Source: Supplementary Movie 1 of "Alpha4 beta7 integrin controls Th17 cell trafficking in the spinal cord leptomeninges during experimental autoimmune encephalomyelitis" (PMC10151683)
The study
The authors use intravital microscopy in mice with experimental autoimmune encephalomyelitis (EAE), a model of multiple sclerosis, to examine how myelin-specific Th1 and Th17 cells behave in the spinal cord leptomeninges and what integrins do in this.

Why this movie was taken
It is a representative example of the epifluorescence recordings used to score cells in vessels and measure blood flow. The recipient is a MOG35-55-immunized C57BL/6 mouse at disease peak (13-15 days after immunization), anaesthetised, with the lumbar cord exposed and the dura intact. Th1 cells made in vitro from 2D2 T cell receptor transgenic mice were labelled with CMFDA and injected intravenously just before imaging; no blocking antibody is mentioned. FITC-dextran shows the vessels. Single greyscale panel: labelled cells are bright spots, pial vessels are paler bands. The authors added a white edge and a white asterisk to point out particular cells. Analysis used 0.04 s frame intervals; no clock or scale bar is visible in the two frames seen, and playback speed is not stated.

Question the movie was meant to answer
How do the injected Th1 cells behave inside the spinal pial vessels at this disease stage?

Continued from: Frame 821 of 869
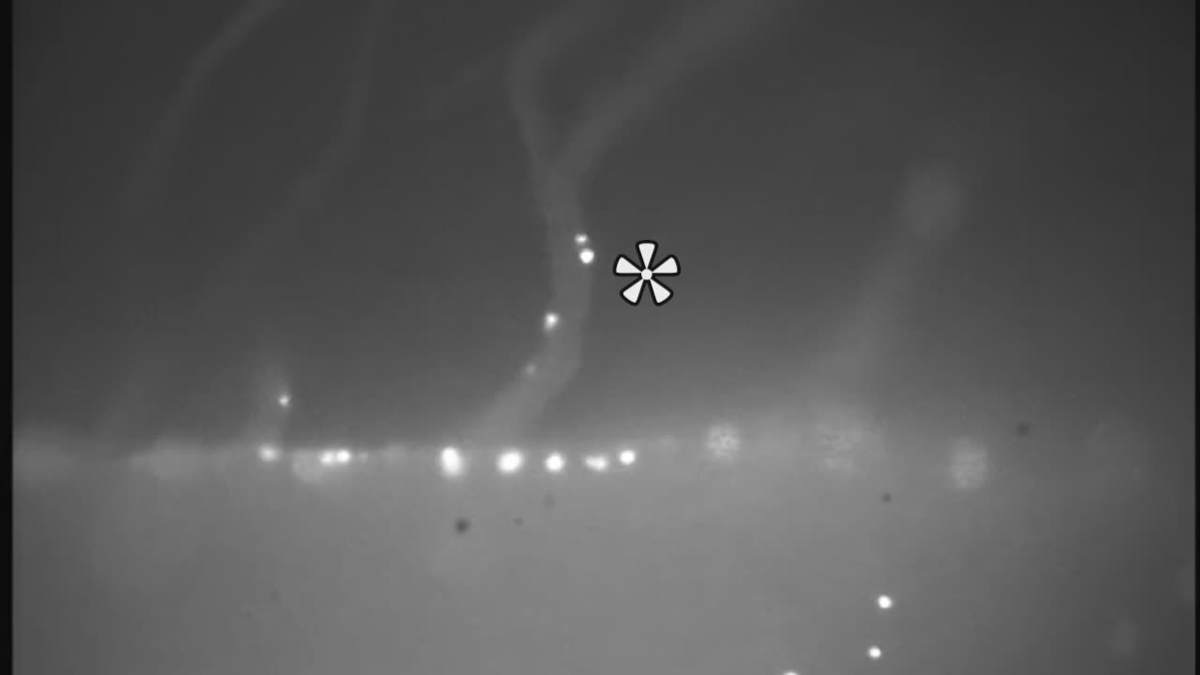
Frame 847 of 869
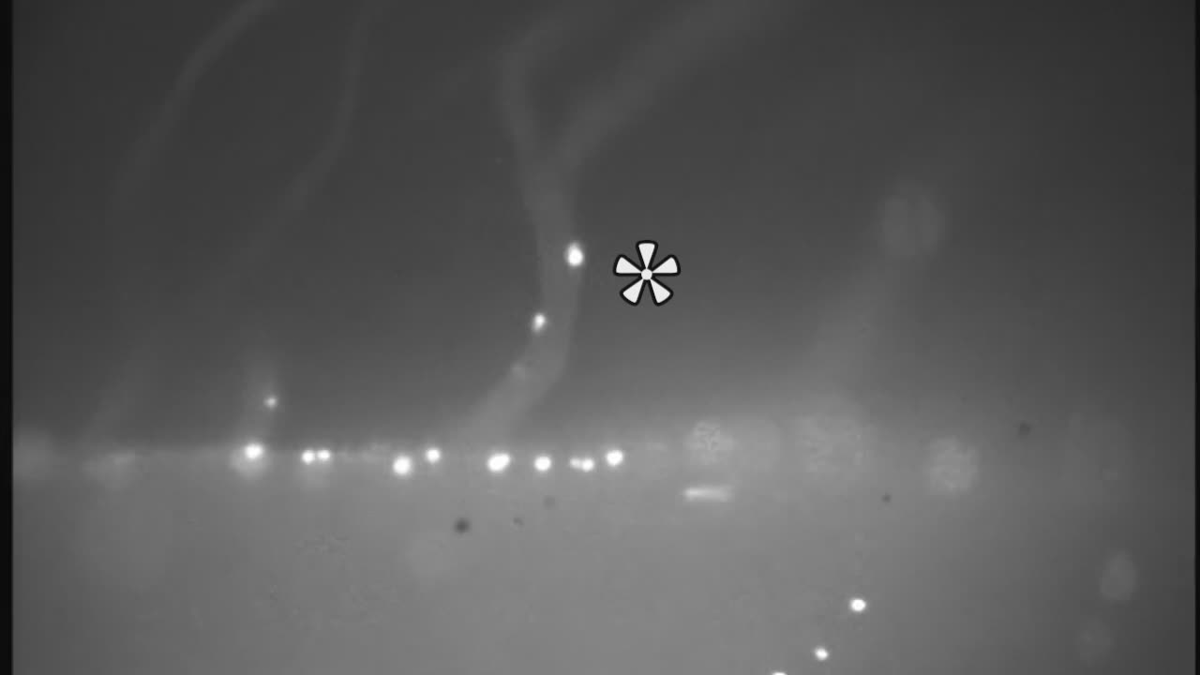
The incoming feeding-branch Th1 cell now reaches the asterisk cell, and the endothelium keeps its grip on the latter. The newcomer closes most of the gap within about 0.4 s, then slows sharply and ends overlapping it, while asterisk and arrow cells keep their spacing. I had left collisions untested; this gentle one does not dislodge the held cell within about half a second. The newcomer probably brakes through its own bonds or is physically blocked.

At the broad vessel's margin, a blurred cell slides past a brighter, nearly stationary one on its lumen side and pulls about two diameters ahead, mostly in the last 0.4 s. Farther downstream, another blurred roller slows as it draws level with a cell at the side-branch mouth. Again, rollers pass holders, and speed changes cell by cell.

Farther in, one roller travels about three times as far as another. A streak marks a cell moving perhaps twentyfold faster than these, if exposure filled one frame: adhesion, not slow blood, holds the others back.

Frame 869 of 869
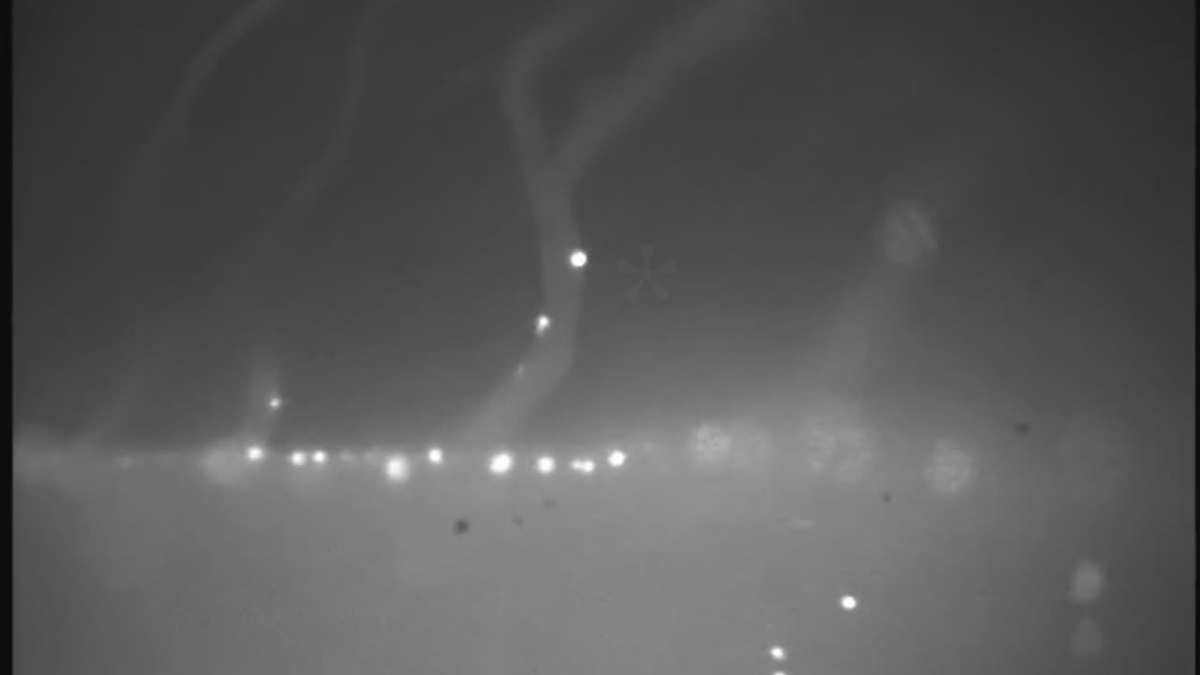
The feeding-branch newcomer presses further onto the asterisk cell, and the endothelium still does not let that cell go. Their two lobes stay distinct as breathing brings them into focus, then merge into one round spot in the last 0.3 s or so, while the spacing to the arrow cell hardly changes. The newcomer has probably begun sliding over its neighbour, though defocus may help hide the boundary.

At the broad vessel's margin, a blurred roller that had slowed beside the cell at the side-branch mouth moves on past it, while that cell holds. Two small neighbours part as one outpaces the other. Farther in, one roller covers three to four diameters, another about one, and streaks mark unbraked cells.

Over roughly 35 s, these vessels support arrest, slow rolling and repeated release side by side. No cell visibly crosses the wall, but this is too short to judge crawling or extravasation, and nothing here identifies which integrins act.

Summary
In EAE-inflamed pial vessels, reversible adhesion lets Th1 cells resist blood flow while they probe the endothelium. Cells in a draining branch, and along the broad vessel it feeds (probably a vein), held or moved far slower than unbraked cells, one of which swept down the branch past the marked cells in about 0.3 s near 17 s. The arrow cell rolled slowly and unevenly, slipping about three diameters by about 19 s, then held to the end near 35 s.

Compared with the stationary faint cell downstream, the asterisk cell also slipped about two-thirds of a diameter, mostly in the first 5 s and in step with the arrow cell at first; from about 9 s it stayed firmly held. Along the broad vessel, cells paused, released singly, ran several diameters and were caught again, and passed held neighbours. Another cell was in the feeding branch by about 12 s, rolled toward the junction, and near 34 s reached the asterisk cell without dislodging it. In other inflamed cord vessels, PSGL-1 and E- and P-selectin support rolling and α4 integrins support firm adhesion (PMC5387098).

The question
The movie answers this partly. At disease peak, injected Th1 cells do not simply pass through: some roll slowly, some hold for most or all of the recording, and others switch between the two. Frames 1, 231, 341 and 467 show the arrow cell's slow rolling, and frames 577 to 869 its later hold. By a published criterion of at least 20 s without movement (PMC5387098), the asterisk cell, held from about frame 231, counts as arrested, whereas the arrow cell's hold of about 16 s is too short to tell. The faint branch cell keeps its place throughout. Frames 125 to 139, 623 to 627 and 791 show stop-and-go movement, and frames 421 to 429 and 847 the faster, unbraked cells. The movie does not settle crawling, extravasation, typical frequencies or which integrins act: it is one short example without blockade.

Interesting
1. Some wall-held cells let go, ran three to eight diameters in half a second or less, and stopped again (frames 125–139, 397–413, 623–627). Breathing does not explain uneven rolling: over many breaths of about 1.1 s, cells moved no consistently faster during the tissue shift than between shifts. A cell that loses its bonds probably rides slow flow near the wall until it meets ligand or a held cluster. The hops are clear, the cause a guess. Test: faster imaging of hop lengths and stopping sites, with and without PSGL-1, selectin or α4 blockade.

2. The arrow cell passed from rolling to a hold of about 16 s without visible crowding. Chemokine-triggered integrin activation or a patch rich in ligand could explain this. The change is clear, the cause a guess. Test: label VCAM-1 and ICAM-1, map stopping sites, and compare pertussis toxin-treated cells, in longer recordings.

3. The newcomer slowed and overlapped on reaching the asterisk cell. Held cells might help capture others, but most rollers pass neighbours, so blockage or coincidence remains likely. Low confidence. Test: faster confocal imaging of many encounters, with PSGL-1 or L-selectin blockade.

